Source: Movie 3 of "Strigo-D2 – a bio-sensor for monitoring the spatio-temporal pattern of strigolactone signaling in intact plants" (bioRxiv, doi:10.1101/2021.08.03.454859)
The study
The authors build a two-colour fluorescent sensor for signalling by strigolactones (SLs, plant hormones), put it stably into Arabidopsis thaliana, and test how it behaves in different tissues of intact seedlings.

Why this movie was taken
It is one of a set filming different organs after adding the SL (+)-5-deoxystrigol ((+)-5DS); this one is the root maturation zone of a 4-day-old seedling. Green is mVenus fused to the D2 domain of SMXL6, a protein targeted for degradation by the SL pathway. Magenta is nuclear-localised mCherry, the reference for normalisation. Both are driven by the 35S promoter from one transgene; overlap looks whitish. Single panel, confocal; stacks (5 µm steps) were shown as maximum projections. Time 0 was taken before (+)-5DS was added (0.5 µM in the matching figure); focus was then readjusted. The printed clock runs from 0 to 70 min over 8 frames, so probably 10 min apart. Scale bar 50 µm. No mock-treated root is shown.

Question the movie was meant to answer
Do the sensor and reference signals in root maturation zone nuclei change after (+)-5DS is added, and if so, how and when?

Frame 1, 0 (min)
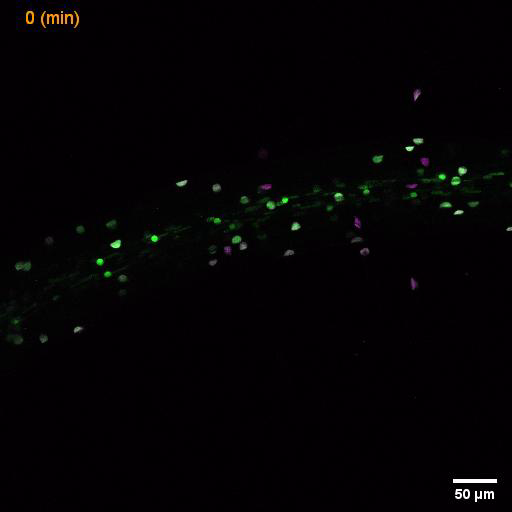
These root cells make a degradable sensor and a stable reference from one transgene, so the mVenus-to-mCherry balance in each nucleus indicates how much sensor is retained. From other work, strigolactone binds and is hydrolysed by the receptor D14, which then brings SMXL6 to the MAX2-containing SCF ubiquitin ligase for destruction by the proteasome. The D2 domain is enough to route mVenus into this pathway, while nuclear mCherry should be spared. Adding (+)-5DS therefore tests whether mature root cells can perceive the hormone and how quickly they clear the target.

Before treatment, most nuclei hold both proteins, so the sensor is accumulating and strigolactone signalling is not strong enough to remove it. The balance already differs between cells: compact nuclei near the root axis hold about two to three times more mVenus per mCherry than most outer nuclei, whereas a few others are mostly mCherry. Of two elongated bodies lying well outside the main body of the root, probably root-hair nuclei, one is mCherry-dominated and the other more mixed. Low mVenus could mean endogenous signalling, but cell-type differences in sensor synthesis or turnover, or in optical depth, could also explain it. The faint axial streaks in the mVenus channel may be stele autofluorescence or sensor in elongated vascular cells, so they are a less secure readout than nuclei.

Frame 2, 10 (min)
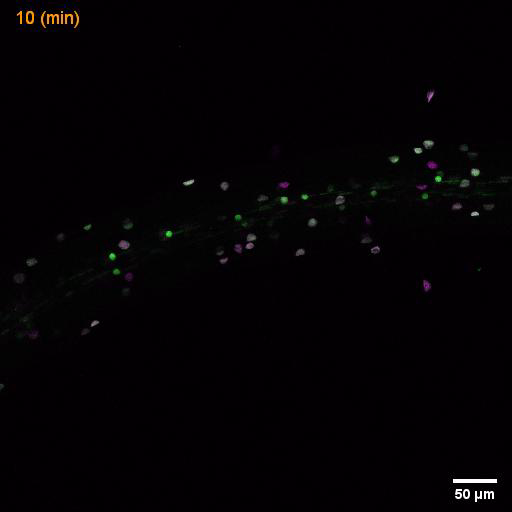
Many root cells appear to be losing the D2 sensor within about 10 min of (+)-5DS addition, as expected if D14 and MAX2 are already sending it to the proteasome. Across the outer tissues, nuclei that held somewhat more mVenus than mCherry are now nearly balanced, having lost about a fifth to a quarter of their mVenus, and a few cells have lost more than half; their mCherry remains clearly visible. Slower synthesis alone would be a less likely cause, since 35S drives both proteins and existing mVenus would have to decay this fast.

Small, round nuclei along the axis still look strongly mVenus-rich, but they too have lost roughly a third of their mVenus. They look less affected because they started with far more sensor per mCherry, so the inner cells do not appear to be waiting for hormone. The outlying probable root-hair bodies change little.

Refocusing after treatment limits the comparison: the whole root shifted about 15 µm along its axis and the axial streaks also dim, so part of the mVenus loss could be optical. The altered balance within individual nuclei is stronger evidence than brightness.

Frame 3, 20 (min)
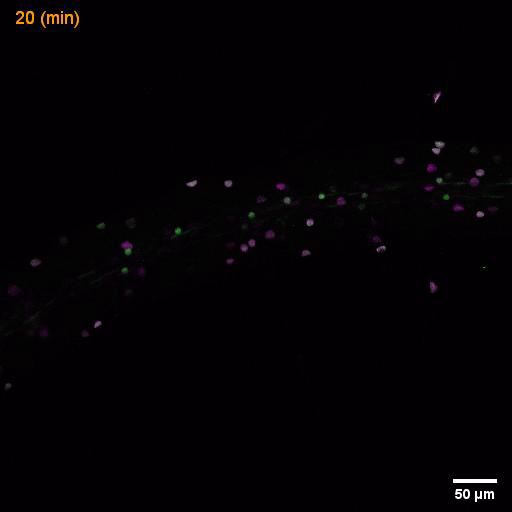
The root cells continue to lose the D2 sensor through 20 min, so degradation is outpacing 35S-driven resupply. About half of the starting mVenus is gone, and nuclei in outer tissues that were balanced now tip toward mCherry, some almost completely, while their mCherry stays clear. That points to loss of sensor rather than of nuclear signal overall. In other work, full-length SMXL6-YFP in Arabidopsis root tips also falls sharply within 20 min of rac-GR24, and MG132 or loss of MAX2 blocks this (PMC5200909).

The axial cells are clearing at least as fast: most of their small, round nuclei have lost more than half of their mVenus and several have gone pale, though they still look mVenus-rich because they began with more. This argues against slow hormone delivery or insensitivity in inner tissue. The outlying probable root-hair bodies again change little. Without a mock root, selective mVenus bleaching remains possible.

Some nuclei also move along the root by 10–15 µm beyond a whole-root shift of about 7 µm, while neighbours merely follow it. This is probably nuclear migration, which in other work is driven by actin and, in roots, by myosin XI-i (PMC4765795). Many nuclei that were flattened are becoming rounder.

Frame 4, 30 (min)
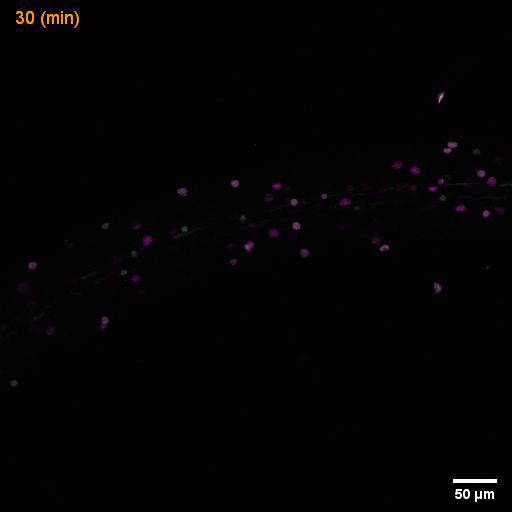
The root cells, inner and outer alike, have now lost most of their D2 sensor. The small, round axial nuclei that were the last strongly mVenus-rich ones have become dim and nearly balanced, keeping only about a sixth of their starting mVenus, compared with nearly a third in outer nuclei. They were last to change balance because they held the most sensor, not because they cleared more slowly. Their mCherry is weak, however, so their ratio is less secure than in outer cells.

Outer cells continue clearing too: several pale nuclei now tip toward mCherry, which stays clear. That makes a general optical loss unlikely, though selective bleaching is still possible. The axial streaks have faded along with the nuclei, to about a third of their starting mVenus signal, so they are not a stable autofluorescence reference and may be partly sensor. Some nuclei keep a pale mix, either from incomplete clearance or from two nuclei overlapping in projection.

Neighbouring nuclei have moved roughly 15–20 µm in opposite directions along the root, supporting nuclear migration within cells. Few nuclei remain flattened, as if they had relaxed from the cell edge.

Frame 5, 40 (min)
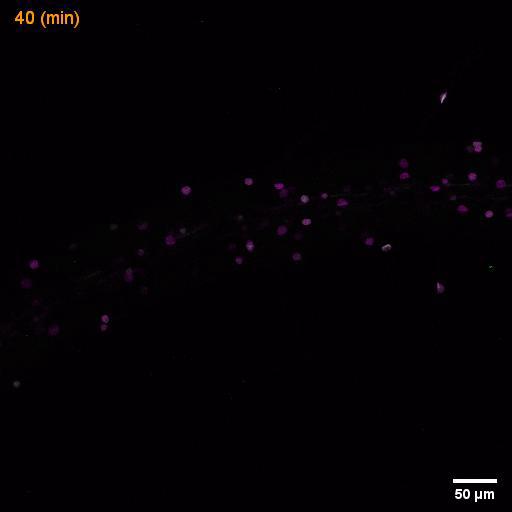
The root cells are approaching a low-sensor state: many outer cells had already cleared most D2-mVenus and now change little, whereas slower cells are still losing it. About a fifth of the starting mVenus remains overall. Near the axis, one small nucleus has gone from pale to clearly mCherry-dominated, and several of the last faint mVenus-rich ones have nearly faded. Degradation probably now comes close to balancing 35S-driven resupply in the early responders. The axial streaks dim too, so bleaching may contribute to the fading, but mCherry holds steady and the change in balance still supports sensor loss.

Some cells are slow. Two nuclei near the middle of the root still look pale, although they have lost roughly two-thirds to three-quarters of their mVenus; a larger starting pool or weaker D14–MAX2 activity could explain that. The body at the root edge and the outlying probable root-hair bodies are different: their balance has not changed since before treatment. They may be unresponsive cells, or damaged or autofluorescent material.

Nuclei keep moving in opposite directions along the root, some by perhaps 25 µm, while the probable root-hair bodies barely shift, consistent with ongoing migration within living cells.

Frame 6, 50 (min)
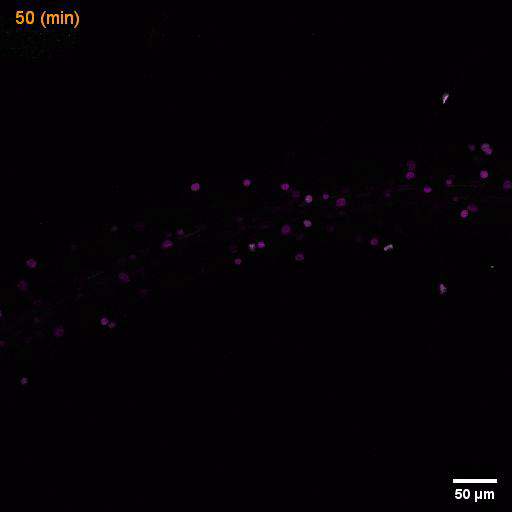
The root cells have now cleared most of their D2 sensor, and only the slower ones still change visibly, as expected if degradation in the early responders has come close to balancing resupply. A small nucleus beside the stele and one at the far root margin go from greyish to mCherry-tinged. One of the two pale nuclei near the middle of the root also tips further toward mCherry, so that cell is slow rather than insensitive; the other hardly changes in this interval. The pale edge body and the probable root-hair bodies again show no loss, which fits either unresponsive cells or material that carries no regulated sensor.

Nuclear migration continues. Two neighbours appear to have passed each other along the root, one by perhaps 25–30 µm. One apparently mixed nucleus near the middle now resolves into a pale and an mCherry-dominated nucleus, so its mixed look came from two cells overlapping in projection. Their contrast shows how differently nearby cells retain sensor.

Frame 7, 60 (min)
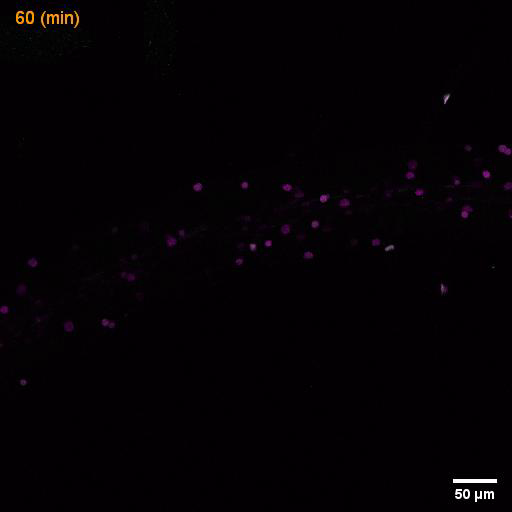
The root cells stay in a low-sensor state, so D2 degradation still at least matches 35S-driven resupply an hour after (+)-5DS addition. Most nuclei keep their mCherry-dominated balance, and total mVenus no longer falls measurably. Only a slow cell still visibly clears: the pale nucleus just above the middle of the root is now mCherry-dominated. The nucleus at the far root margin keeps the intermediate balance it had already reached, and the pale nucleus that had separated from its overlapping neighbour shifts only slightly.

The edge body and the two outlying probable root-hair bodies remain whitish, irregular and almost stationary, with mVenus and mCherry both essentially as before treatment. Damaged cells or autofluorescence explain this as well as weak D14–MAX2 activity does, so they are poor evidence for hormone insensitivity.

Nuclear migration continues: the clearing nucleus moves about 17 µm, and two touching nuclei (or one lobed nucleus) travel about 20 µm together while a neighbour hardly moves. Sensor loss therefore occurs in cells that still look active.

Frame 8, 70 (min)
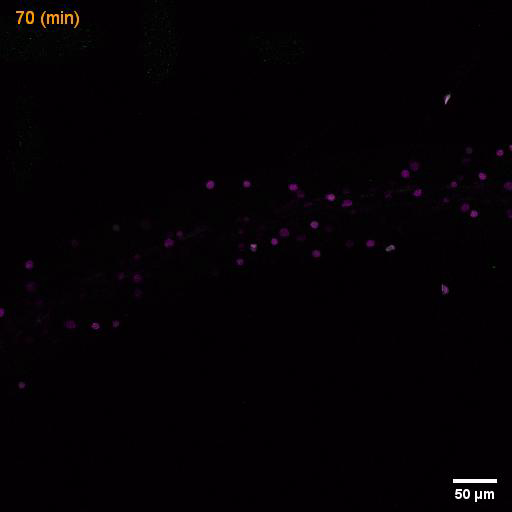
The root cells hold the low-sensor state reached earlier. Seventy minutes after (+)-5DS addition, nearly all nuclei remain mCherry-dominated with no convincing mVenus recovery, so degradation probably still offsets 35S-driven resupply. A few faintly greyish nuclei toward one flank of the root are too dim to show returning sensor.

One pale nucleus near the middle of the root has barely moved or cleared and now looks patchy. It could be a slow cell, but overlapping or damaged material is equally possible, as for the whitish edge and outlying structures.

Nuclei keep migrating: one outer nucleus shifts about 14 µm while its neighbour hardly moves, and several touching pairs separate, showing that they were distinct nuclei overlapping in projection.

Overall, mVenus is already falling by 10 min, in inner and outer nuclei alike, is halved by about 20 min and levels off around 40–50 min at roughly 15% of its starting value, while mCherry in the same nuclei falls by less than a fifth. That fits D14–MAX2-driven degradation, but without a mock root, selective mVenus bleaching is not excluded.

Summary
Strigo-D2 root cells make a degradable D2-mVenus sensor and a stable nuclear mCherry reference from one transgene. In other work, D14 perceives strigolactone and, with SCF-MAX2, sends SMXL6 to the proteasome. The D2 domain should place mVenus under the same control.

At 0 min most nuclei held both proteins. Small axial nuclei carried two to three times more mVenus per mCherry than most outer ones, while a few nuclei were already mCherry-dominated. By 10 min after (+)-5DS, nuclei throughout the root had lost about a quarter of their mVenus, and by 20 min about half. Axial nuclei looked mVenus-rich for longer because they started with more, but they lost it at least as fast as outer nuclei, and most was gone by 30–40 min. From about 40–50 min most cells held a low-sensor state that lasted to 70 min, probably because degradation at least matched resupply. A few slow nuclei cleared at 50–60 min. Three whitish, irregular, stationary bodies at or outside the root edge never changed and may be damaged or autofluorescent. Nuclei kept moving along the root throughout, so many cells appeared active.

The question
Yes, the signals change. In 12 nuclei followed from start to end, D2-mVenus fell by about 28% at 10 min, 52% at 20, 72% at 30, 80% at 40 and 84% at 50, then stayed flat to 70 min, while mCherry fell by only about 17%. Inner and outer nuclei began together. The comparison of 0, 20 and 40 min shows it best.

The movie answers whether and when the balance changes clearly, but the cause only partly. Degradation through D14 and MAX2 fits, and SMXL6-YFP in Arabidopsis root tips is lost within 20 min of rac-GR24 in a MAX2- and proteasome-dependent way (PMC5200909). Yet there is no mock root. Refocusing after time 0 affects the first interval, and selective mVenus bleaching could contribute. In a companion movie of another treated organ, filmed every 10 min, mVenus hardly fell over the first 20 min, which argues against strong bleaching if the settings were alike. The numbers come from compressed projections, so they are relative.

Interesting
1. Axial nuclei held the most sensor yet cleared proportionally as fast as outer ones. Their apparent delay comes from the higher starting balance, so slow hormone penetration is not needed; (+)-5DS may cross the outer layers quickly. I am fairly sure of the matching fractional loss, less so of the reason, since depth, refocusing and weak mCherry limit axial ratios. Faster imaging from the moment of addition, with depth-resolved ratios and tissue-specific D14 expression, would test this.

2. Nuclei migrated about 10–30 µm between frames after allowing for whole-root drift, and many that were flattened at 0 min had rounded by 20–30 min. Actin and myosin XI-i both move and elongate root nuclei (PMC4765795), so a change in that system, or a response to handling, osmotic change or hormone, is possible. Migration is fairly secure; rounding is less so, given refocusing and projection. Faster 3D imaging of mock, *d14* and *myosin xi-i* roots would test this.

3. Some nuclei were mCherry-dominated before treatment, and those that could be followed lost part of the little mVenus they had. They may already sense endogenous strigolactone, or turn D2 over differently. The difference is clear, but its meaning is a guess. A strigolactone-biosynthesis mutant, *d14*, and a degradation-resistant D2 could distinguish these.

